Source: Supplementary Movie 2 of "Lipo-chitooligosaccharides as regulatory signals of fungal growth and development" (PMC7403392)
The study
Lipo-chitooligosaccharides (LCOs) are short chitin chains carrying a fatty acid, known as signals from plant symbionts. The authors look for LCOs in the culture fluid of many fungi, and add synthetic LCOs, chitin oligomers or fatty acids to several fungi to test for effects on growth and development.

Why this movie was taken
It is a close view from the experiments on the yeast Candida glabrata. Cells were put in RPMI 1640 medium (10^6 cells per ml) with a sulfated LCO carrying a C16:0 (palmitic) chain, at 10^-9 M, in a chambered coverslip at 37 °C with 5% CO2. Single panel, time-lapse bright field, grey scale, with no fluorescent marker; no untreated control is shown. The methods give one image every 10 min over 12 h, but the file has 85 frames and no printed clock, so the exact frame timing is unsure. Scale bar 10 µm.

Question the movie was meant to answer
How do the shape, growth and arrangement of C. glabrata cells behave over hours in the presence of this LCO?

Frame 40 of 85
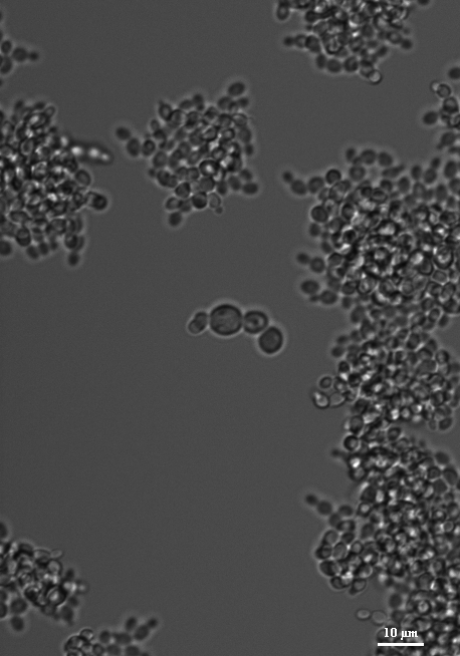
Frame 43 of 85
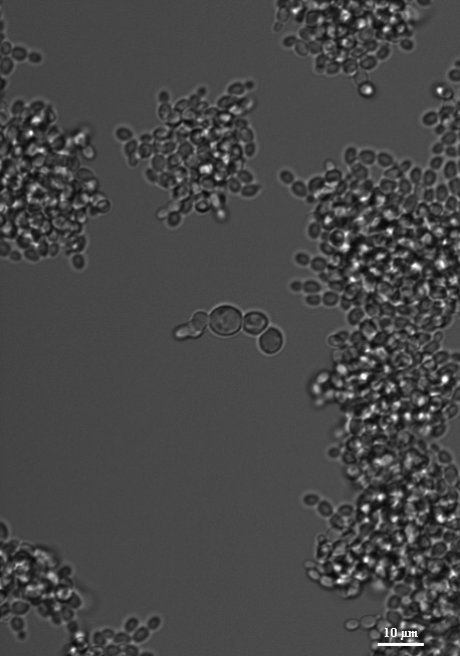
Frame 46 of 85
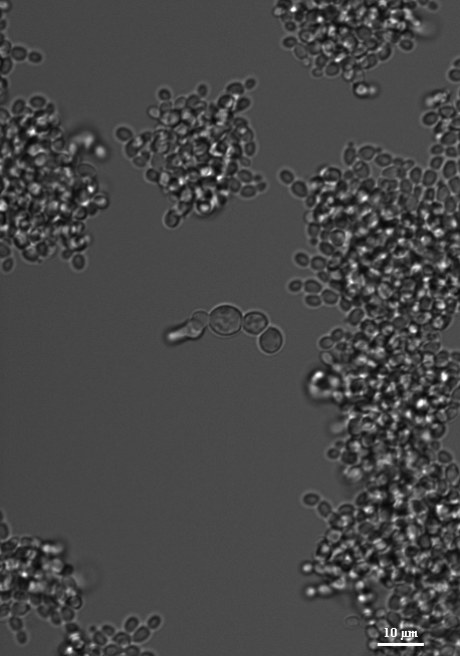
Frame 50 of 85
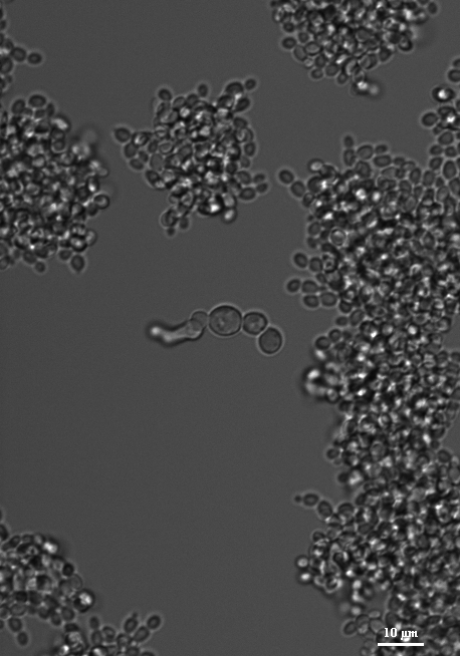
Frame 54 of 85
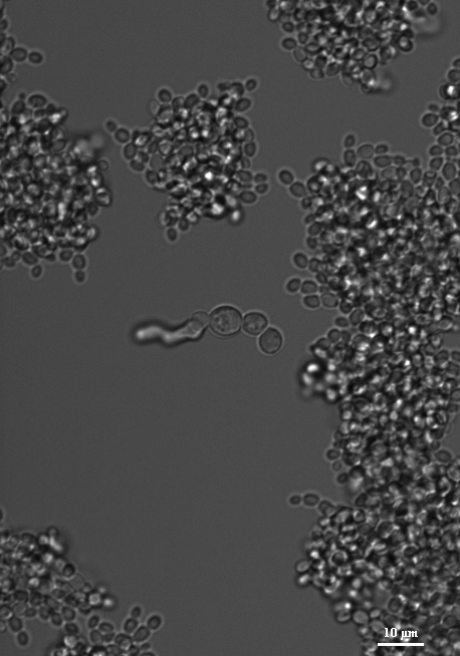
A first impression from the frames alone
One cell line switches from round growth to sustained tip extension while thousands of micrometres of neighbouring rim stay yeast-form. Seen: the swollen cell makes a rounded bud with a constriction at its base. From about frame 41 growth moves to the far part, which becomes a narrow, bent process about 19 µm long and then stops. No readable rim cell in the same medium does this. Known: C. glabrata does not readily form true hyphae but can form pseudohyphal chains. Inference: the bud started in rounded yeast mode and only then switched to persistent apical growth, so the decision was probably made within the bud and not at bud emergence. Whether it is one long cell or a chain bent at hidden septa is unresolved.

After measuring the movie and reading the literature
Two swollen yeast cells budded into filaments
In both time-lapse movies of Candida glabrata, the one filament that could be followed came from a daughter cell that went about 22-26 frames without budding and swelled well above normal size, then made a small round bud that began growing from its far end within one to two frames; most other swollen cells made no filament.

What cannot be tested comes first. There is no untreated movie and no nuclear, septin or wall marker, so cause and mechanism stay open. One test also went against a general rule: in Movie 1's cluster of roughly eight to ten swollen cells, counted by eye, only one elongated outgrowth is visible by the end. Swelling does not suffice for a filament.

The first reader's observation holds. In the main movie nearly every cell grows as ordinary budding yeast, but one isolated chain differs. A nub appears on its largest cell at frame 38, is a rounded bud at 39, and from 40-42 extends a narrow process. The tip advances about 0.83 µm per frame and stops by frame 59 at roughly 19-20.7 µm, while bends behind it stay fixed. Drift is too small to matter. The mat outline totals about 1,080 µm, not thousands.

The more useful finding lies earlier. The cell carrying the filament emerged at frame 12 and did not bud for 26 frames, widening from 4.2 to 6.9 µm while a nearby mat doubled in area about every eight frames. Movie 1, with another LCO, repeats the order: a daughter from frame 21-24 reaches 6.2 µm, nubs at 46, carries a small round bud at 47, a dumbbell at 48 and a tube at 49-50. So swelling without budding preceded the filament in 2 of 2 tracked cases. A simple delay is not the same thing: another founder stayed unbudded to frame 13, grew to only 3.8 µm and then made normal yeast.

A change from round to tip-directed growth within one bud is supported as a description. In Movie 1 base and tube share an open-looking outline, arguing against a tilted row of yeast. Yet that base also widens, so growth is not purely apical, and in the main movie an arc at the base leaves two cells possible. The round stage lasts only one or two frames and may be any bud's ordinary start. A 'decision in the bud' is inference.

The paper counts LCO-induced pseudohyphae, none in controls; it names swollen cells in a movie legend and shows filaments on large cells in Fig. 4a. It does not describe the order. C. auris makes giant cells and filaments under replication stress, and enlarged C. albicans cells form germ tubes late in this medium. This is a new case of a known kind, resting on two lineages; a slow variant or contaminant is not excluded.

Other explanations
(1) Stress pseudohyphae from a delayed or faulty cell cycle; about 50%, compatible as mechanism, untested. For: C. auris under genotoxins makes filaments and giant round cells (PMC7067593). Against: C. glabrata keeps dividing under MMS with a weak checkpoint (PMC7773997).
(2) Round base and process are two cells in the main movie; about 20%. For: arc and bright spot at the base. Against: timing; Movie 1's continuous outline. A tilted row of ordinary short yeast: under 5%, the tip advances smoothly and the outline is not beaded.
(3) Contaminant or other strain such as enlarged C. albicans; about 10%. For: slow, large lineage; Goliath cells form germ tubes late in RPMI, 37 °C, 5% CO2 (PMC5694484). Against: Movie 1 founder small; none in the paper's controls. Supplementary Fig. 2's contamination PCR concerns culture filtrates, not these wells.
(4) Pre-existing slow variant independent of LCO; about 25%. For: main founder already large; Movie 1 founder unbudded for about 20 frames. Against: zero in controls in Fig. 4b,c; the late founder in the main movie became normal yeast.
(5) Drift or focus artefact; under 2%.

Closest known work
Nearest: PMC7403392 (source, opened): same movies, swollen cells and pseudohyphae named together. Nearest outside: PMC7067593 (passages opened): C. auris under replication stress makes pseudohyphae and sporadic giant round cells, rare unstressed filaments possibly from sporadic DNA damage; the passages do not follow a giant cell into a filament. PMC5694484 (passages opened): enlarged C. albicans Goliath cells form germ tubes after a long delay in the same medium; same order, other species, cells pre-enlarged by zinc limitation. PMC4214790 (passages opened): macrophage-evolved C. glabrata with stable pseudohypha-like yeast chains; heritable separation defect. PMC7773997 (passages opened): C. glabrata divides aberrantly under MMS. PMC8708972 (passage opened): Abf1 depletion enlarges C. glabrata cells. PMC2845612 (abstract only): AspC septin gives atypical elongated pseudohyphae in S. cerevisiae. PMC10512320 (search opening only): LCOs on Laccaria.
Left as new: only the time order in two C. glabrata filaments - missed budding with swelling, round bud, then tip-directed growth.

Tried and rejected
Against a general rule: most swollen cells in Movie 1's cluster made no filament by the end (1 elongated outgrowth among roughly 8-10 enlarged cells). 'A long first-bud delay is enough': rejected, the late main-movie founder became normal yeast. 'Founder must be large': fails in Movie 1. Purely apical growth: contradicted by the widening base in Movie 1. Drift. Rim objects as extra filaments: short yeast chains. No second filament was recognised outside the labelled chain and cluster at Movie 1 frames 60 and 73, though mat interiors are unreadable. Linking filament stop (about frame 59) to mats flattening after about frame 50: projected area saturates by piling and contact, so no claim. Failed measurements: merged objects in Movie 1 sizing; Movie 1 kymograph off axis after frame 50; two diameter fits with SD above 1.1 µm at frames 27-30 and one at 40. None of ten literature searches returned a C. glabrata study following swollen cells into filaments; search covers titles and abstracts only.

